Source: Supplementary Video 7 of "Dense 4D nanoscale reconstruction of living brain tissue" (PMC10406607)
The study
The authors develop LIONESS, a low-exposure super-resolution STED method with deep-learning image restoration. It images living brain tissue whose extracellular space is filled with dye, and can be combined with molecular labels and activity readouts.

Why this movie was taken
It combines chemogenetic stimulation, calcium imaging and tissue structure in one living sample, the hilus of the dentate gyrus in a mouse organotypic hippocampal slice (Prox1-cre::Ai95). Greyscale is LIONESS, inverted: dyed extracellular space is dark, cell interiors are light. Orange is dTomato (confocal), marking mossy fibre boutons that also carry hM3Dq, an excitatory designer receptor activated by the drug CNO. Green is the calcium indicator GCaMP6f (confocal, single plane, brighter when calcium rises), recorded after CNO was given. Only green varies with time; the grey and orange images are the same still repeated in every frame. Confocal signal can extend beyond the LIONESS outlines and include light from above or below the plane. About 2 frames per second; printed clock 0 to 134.1 s. Field 14.8 × 14.4 µm.

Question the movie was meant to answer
Does the calcium signal change over time after CNO, and where does any change lie relative to the orange-labelled boutons and surrounding structures?

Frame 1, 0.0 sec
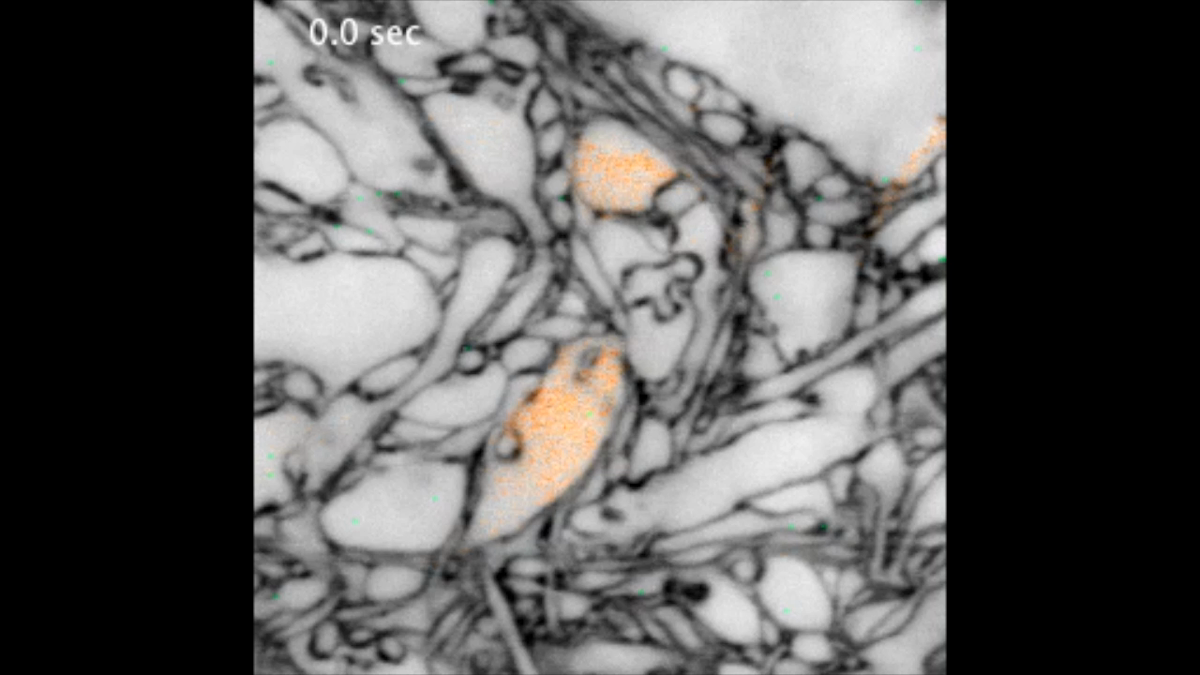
Granule cells of the dentate gyrus send their axons, the mossy fibres, through the hilus, where large boutons release glutamate onto mossy cells and interneurons. Two dTomato-marked profiles fit such boutons: one about 5 µm long, and a smaller one about 2 µm across. A third dTomato-marked profile, about 3 µm long but only about 0.5 µm wide, lies along the border of a very large unlabelled profile and is probably a stretch of mossy fibre axon, perhaps partly out of plane. A round profile outlined by extracellular space indents the larger bouton's edge, probably a postsynaptic spine or thorn pushed into the terminal, as is known for mossy fibre synapses. Unlabelled dendrites, thin axons and probably glial processes pack tightly around them.

Normally an action potential opens voltage-gated calcium channels in the bouton, and the calcium influx drives vesicle fusion; pumps and buffers then clear it. Here CNO, already given, should activate hM3Dq, whose Gq signalling generates IP3, can release stored calcium, and in many neurons raises excitability. GCaMP6f, targeted to Prox1-expressing cells, mainly granule cells, should report any resulting rise.

For now the boutons show no resolved calcium elevation. GCaMP6f gives only isolated specks, scattered over the larger bouton, unlabelled neurites and extracellular space alike, as expected from very few photons. Resting GCaMP6f is dim, so this means low calcium, not absent indicator. Receptor activation may have begun, but this frame cannot show it.

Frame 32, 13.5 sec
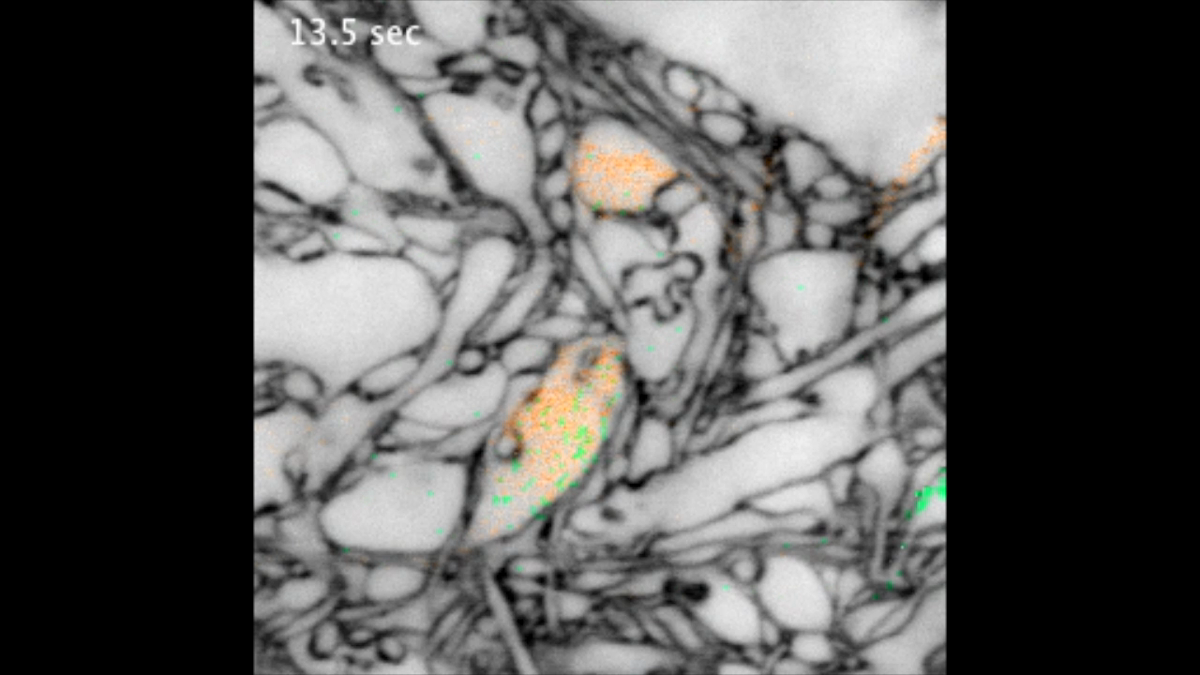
Calcium is now rising inside the larger mossy fibre bouton. Its GCaMP6f signal stays at noise level for about the first 9 s, flickers slightly above it at 10.8 and 12.6 s with a return to rest between, and by 13.5 s is clustered through much of the terminal, more densely on the side away from the indenting spine. So few photons are detected that these clusters cannot be read as separate calcium microdomains.

The likeliest source is spiking in the parent granule cell, made more excitable by hM3Dq, with calcium entering through voltage-gated channels; IP3-driven store release could add to it. One action potential normally raises GCaMP6f within a fraction of a second, so isolated flickers followed by a sharp rise within one 0.9 s sample would suit one or a few early spikes before a burst better than slow release.

The smaller bouton gains only a few specks, so it is not clearly responding. A process at the field's edge, without visible dTomato, goes from near rest to strong signal in the same sample. It may be another Prox1-lineage neurite recruited by network activity, or an hM3Dq-expressing one with undetected dTomato.

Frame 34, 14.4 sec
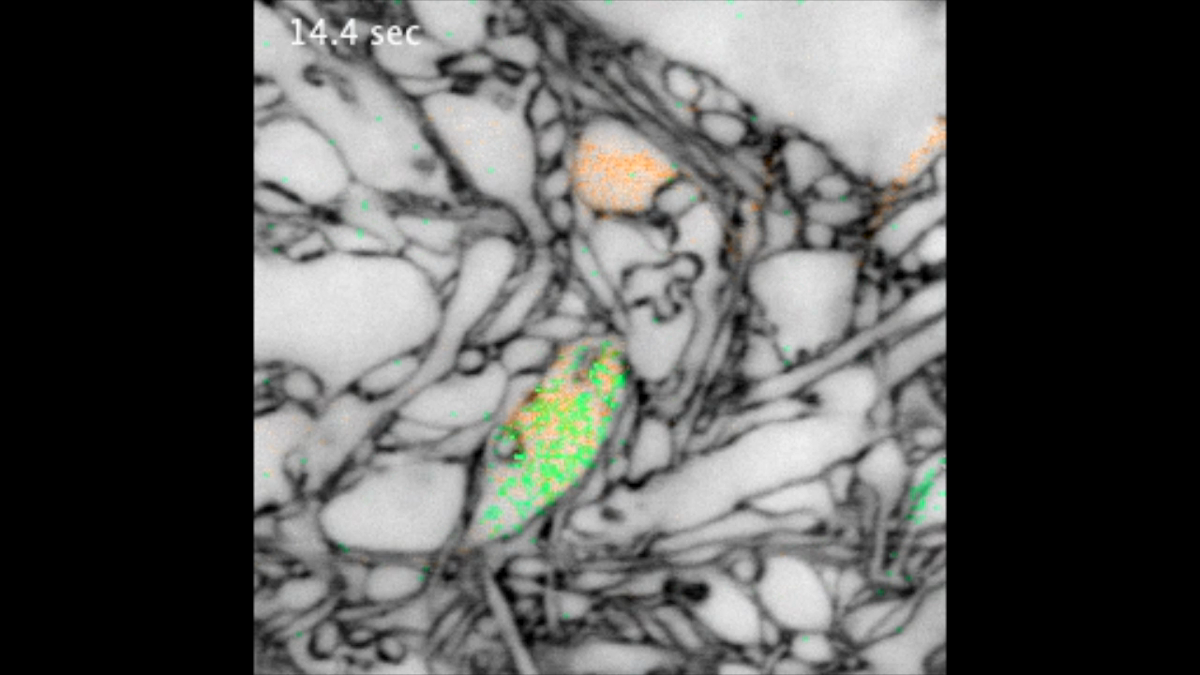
Calcium in the larger mossy fibre bouton now climbs steeply: within one 0.9 s sampling step, GCaMP6f goes from scattered clusters to dense signal through most of the terminal, tip to tip. The earlier bias away from the spine has largely gone, as expected if calcium entering through many channels spreads through the shared cytoplasm. So abrupt a jump makes a burst of granule-cell spikes, driving voltage-gated calcium entry, more likely than slow store release alone, though IP3-driven release could still contribute.

Signal reaches the rim of the indenting spine but leaves its centre nearly clear, so the rise is mainly presynaptic. The spine's own calcium is probably unreported if it belongs to a mossy cell. An interneuron's might be visible, because many caudal-eminence-derived hippocampal interneurons also express Prox1 [PMC3796451]. Glutamate release is likely but not measured.

The smaller bouton stays quiet despite its dTomato, perhaps because it belongs to another granule cell that is still silent. The process at the field's edge remains covered with signal but is already somewhat dimmer than one sample earlier, so its calcium rose slightly ahead of the bouton's. That suits a different axon, or a smaller profile that fills faster.

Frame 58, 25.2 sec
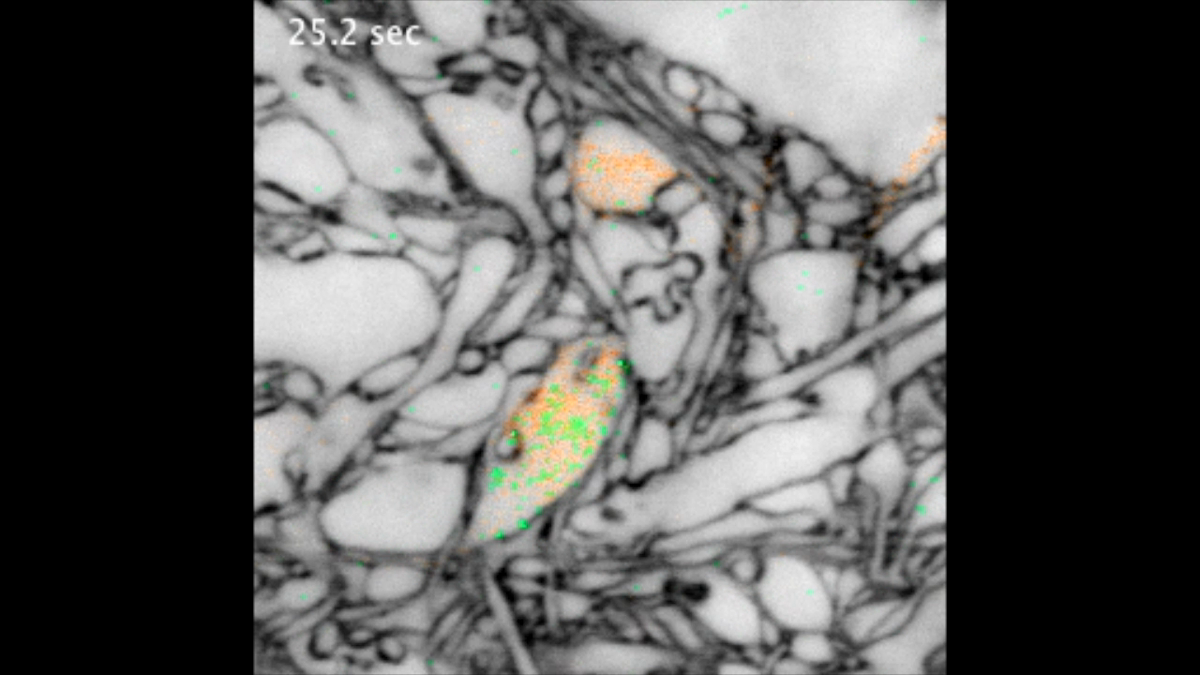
The larger mossy fibre bouton is clearing calcium in an interrupted way, with a fresh rise partway through. GCaMP6f coverage falls steadily to little more than a third of its peak by 20.7 s, climbs back to about two-thirds by 22.5 s, and is down to about half by 25.2 s. The whole terminal dims, with no retreating front, as expected if clearance acts throughout a shared cytoplasm. Membrane calcium pumps and sodium-calcium exchange, with uptake into ER and mitochondria, probably do this work.

A single spike's calcium in other mossy fibre boutons decays with a time constant of about 0.5 s [PMC7685170]. A tail of ten seconds containing a rebound therefore points to renewed calcium entry, probably another run of granule-cell spikes under hM3Dq drive. Renewed IP3-linked release is possible; slow clearance or mitochondrial release alone would not produce a rise.

The edge process stays raised until 20.7 s, drops to a few specks at 21.6 s and does not follow the bouton's rebound, so the two are driven at least partly separately.

The smaller bouton now shows a faint rise: a few more GCaMP6f specks than at rest at 22.5 and 23.4 s, and again at 25.2 s. So small a change is tentative, but it comes about 9 s after the larger bouton's onset.

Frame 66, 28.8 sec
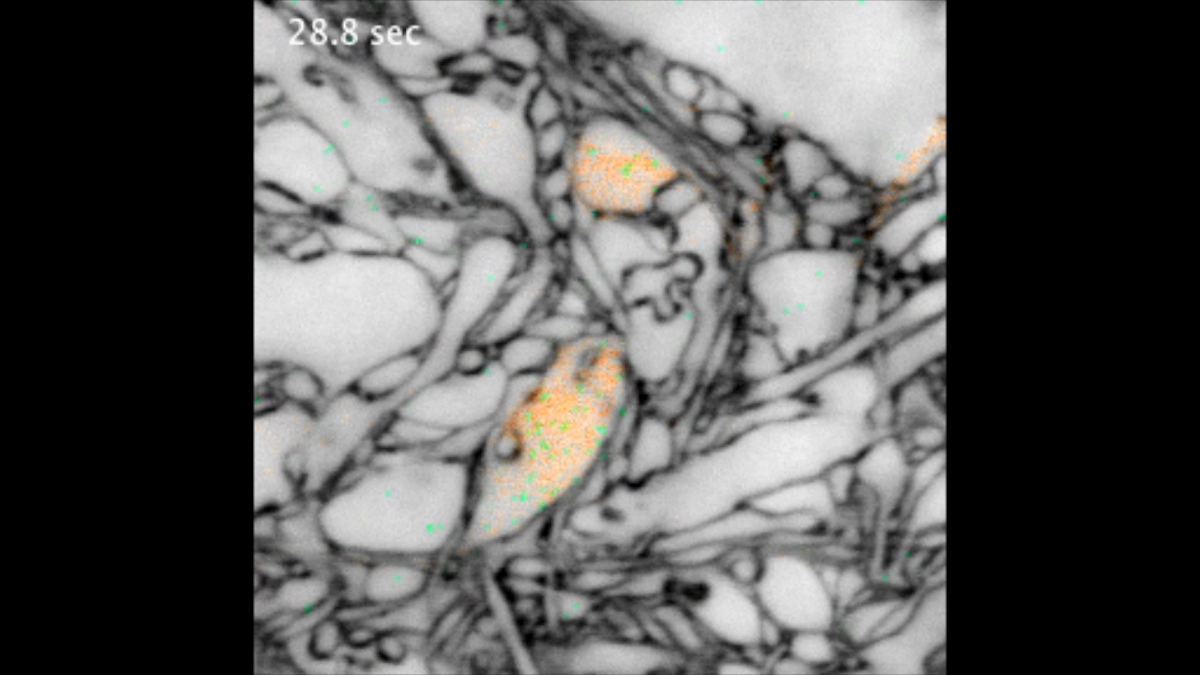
The larger mossy fibre bouton is bringing its calcium down, though not smoothly. GCaMP6f thins at 26.1 s, partly recovers at 27.0 s, and falls to scattered specks by 28.8 s, still far denser than in the resting terminal, so recovery is incomplete. The partial rebound suits a few more granule-cell spikes while pumps and exchangers keep removing calcium. Slow mitochondrial release should tail off more gradually, so it looks less likely as the sole cause. GCaMP6f also binds calcium cooperatively, so a smooth decline can appear abrupt once calcium falls below its sensitive range. The whole terminal dims together.

The smaller mossy fibre bouton is now weakly active. Its GCaMP6f specks are most numerous at 26.1 s and remain above their resting number through 28.8 s, while the neuropil just outside it hardly changes. The rise is small, about a sixth of the larger bouton's peak coverage, and fits one or a few spikes repeated over several seconds. It peaks about 12 s after the larger bouton, far too late for one spike travelling along a shared axon, so a different granule cell, recruited later or driven independently, is more likely.

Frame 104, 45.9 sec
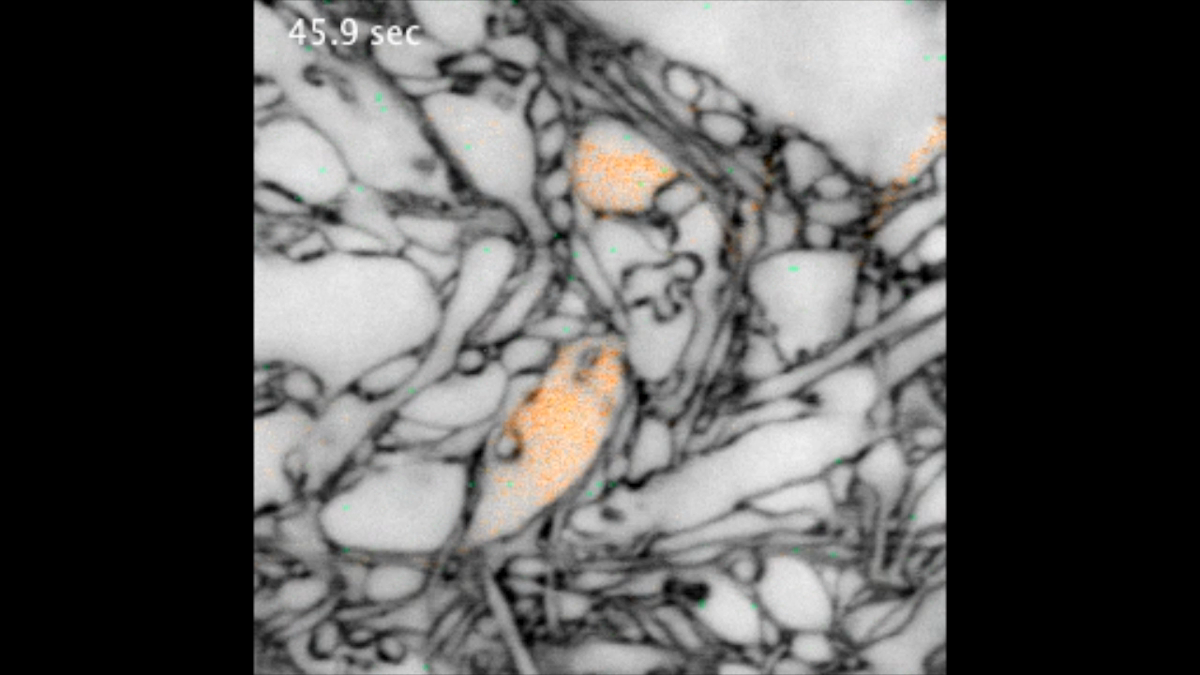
The larger mossy fibre bouton finishes its calcium event and returns to rest. GCaMP6f drops almost to rest at 29.7 s, jumps back through the terminal at 30.6 s, then thins stepwise to a few specks by 34.2 s and reaches resting density from about 35 s. Because specks elsewhere in the field do not fall and rise with it, the dip and rebound probably reflect the bouton itself: calcium was nearly cleared, then entered once more, most simply through a last group of granule-cell spikes.

The tail therefore lasted about 20 s past the peak and looks like several bouts of entry, each followed by clearance within a few seconds. CNO is presumably still present, so hM3Dq drive, if responsible, produces an episode rather than a lasting calcium load. After-hyperpolarisation, inhibition from hilar interneurons or depleted IP3-sensitive stores could each end it. Bleached GCaMP6f could also look quiet, which a second rise would rule out.

The smaller bouton's weak rise fades over about 30-34 s, so it too returns to rest. The thin dTomato-marked profile shows no clear rise.

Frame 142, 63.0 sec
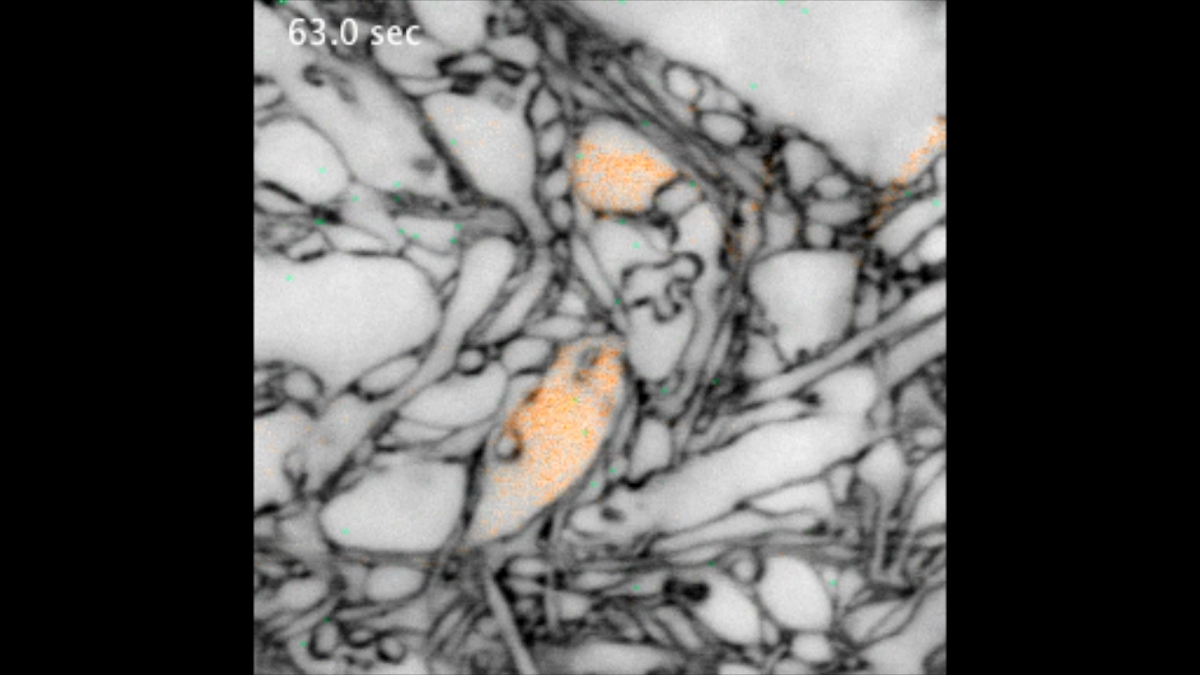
The larger mossy fibre bouton stays at rest throughout this interval. Its GCaMP6f shows only a few specks that change place from frame to frame, so no new sustained calcium rise begins. The smaller bouton is equally quiet.

Calcium has now been near baseline for over 25 s, so hM3Dq activation, if CNO is still bound, is not enough to keep the granule cell in continuous bursts. Most after-hyperpolarisations fade within seconds, so one alone now explains the silence less well. Lasting inhibition, slowly refilling IP3-sensitive stores or loss of a transient network input fit better, but none is measured. Single spikes could also be missed, because their brief, small GCaMP6f signals might be lost at this photon count.

A group of thin neurites without visible dTomato, well away from both boutons, carries slightly more specks than its surroundings. It has done so since before the larger bouton's first episode, so this looks like steady resting GCaMP6f in a bundle of probably Prox1-lineage axons. The denser moment at 54 s lasts one frame and can be explained by chance.

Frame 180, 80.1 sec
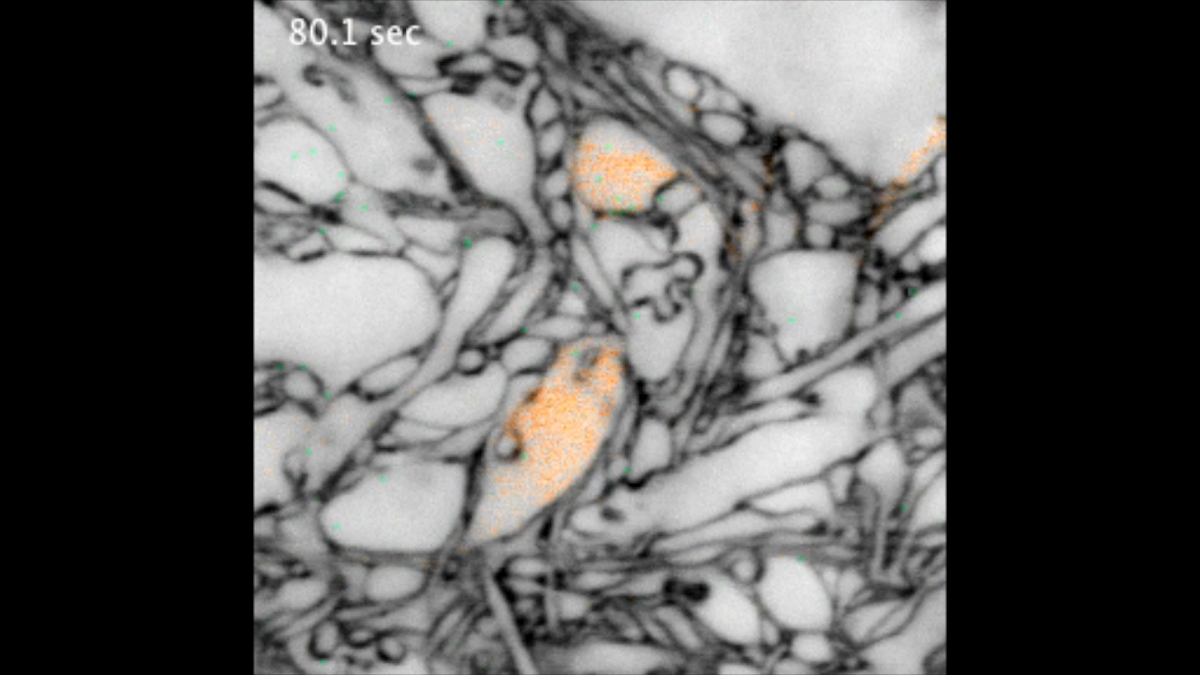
The larger mossy fibre bouton remains at resting calcium, now for about 45 s. Its GCaMP6f shows only a few shifting specks, so no new episode begins. The parent granule cell is probably silent or firing too sparsely to register. The longer the pause, the less a brief after-hyperpolarisation can explain it; lasting inhibition, slow store refilling or loss of a network input remain possible, as does indicator bleaching. The smaller bouton gains a few specks along its edge at 80.1 s, too few to count as a response, and the thin dTomato-marked profile is equally quiet.

The group of thin, unlabelled neurites keeps its low, roughly constant sprinkling of specks, with one denser frame at 68.4 s and sparser ones on either side. No sustained rise or fall stands out from photon noise, so these probably Prox1-lineage axons show resting indicator here. A single spike among them could still be missed.

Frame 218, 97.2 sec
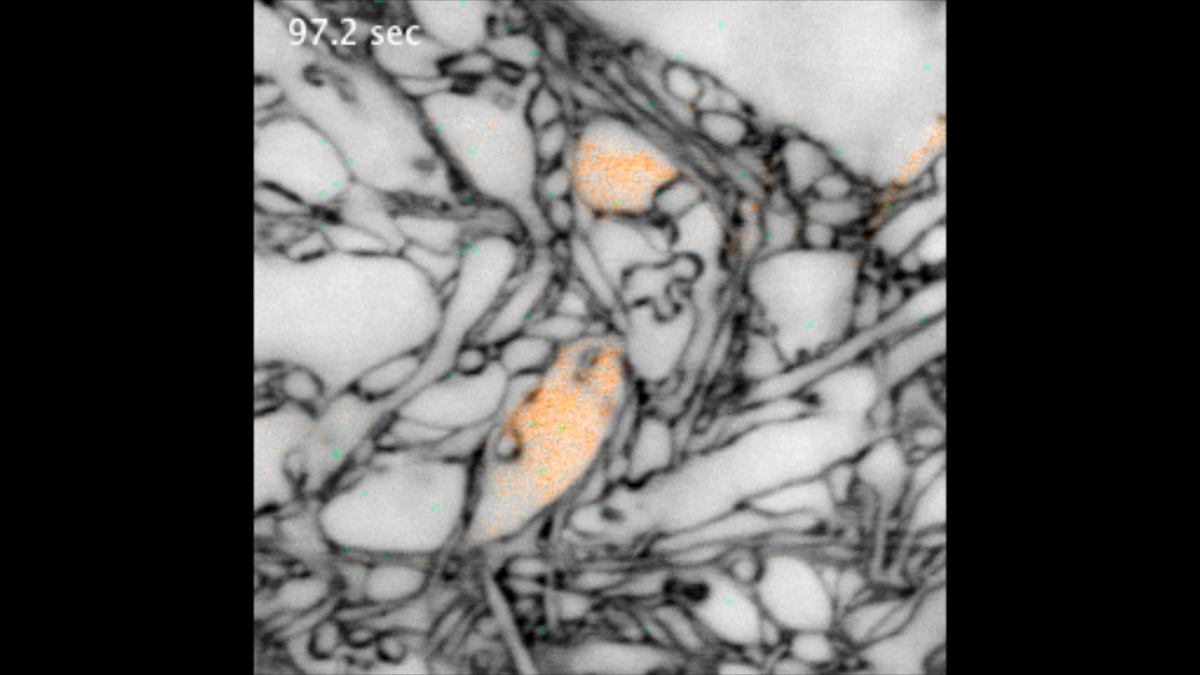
The larger mossy fibre bouton stays at resting calcium, now about a minute after its episode ended. Its few GCaMP6f specks change place between views; those at 97.2 s are no more than earlier flicker. The smaller bouton is also quiet, so neither terminal shows renewed burst firing, although isolated spikes could still escape detection. Continued hM3Dq drive, if CNO remains bound, is not producing regular calcium episodes on this timescale.

A club-ended process lying between the two boutons, without visible dTomato, may be weakly active. Small groups of GCaMP6f specks appear in or beside its rounded end at 88.2, 90.9 and 94.5 s, but each is gone or nearly gone in the next frame, 0.9 s later, so nothing builds up. Brief blips repeated in one place could be single spikes in another Prox1-lineage neurite, cleared within a sample, but they are close enough to photon noise that chance, or indicator just above or below the plane, remains a fair explanation.

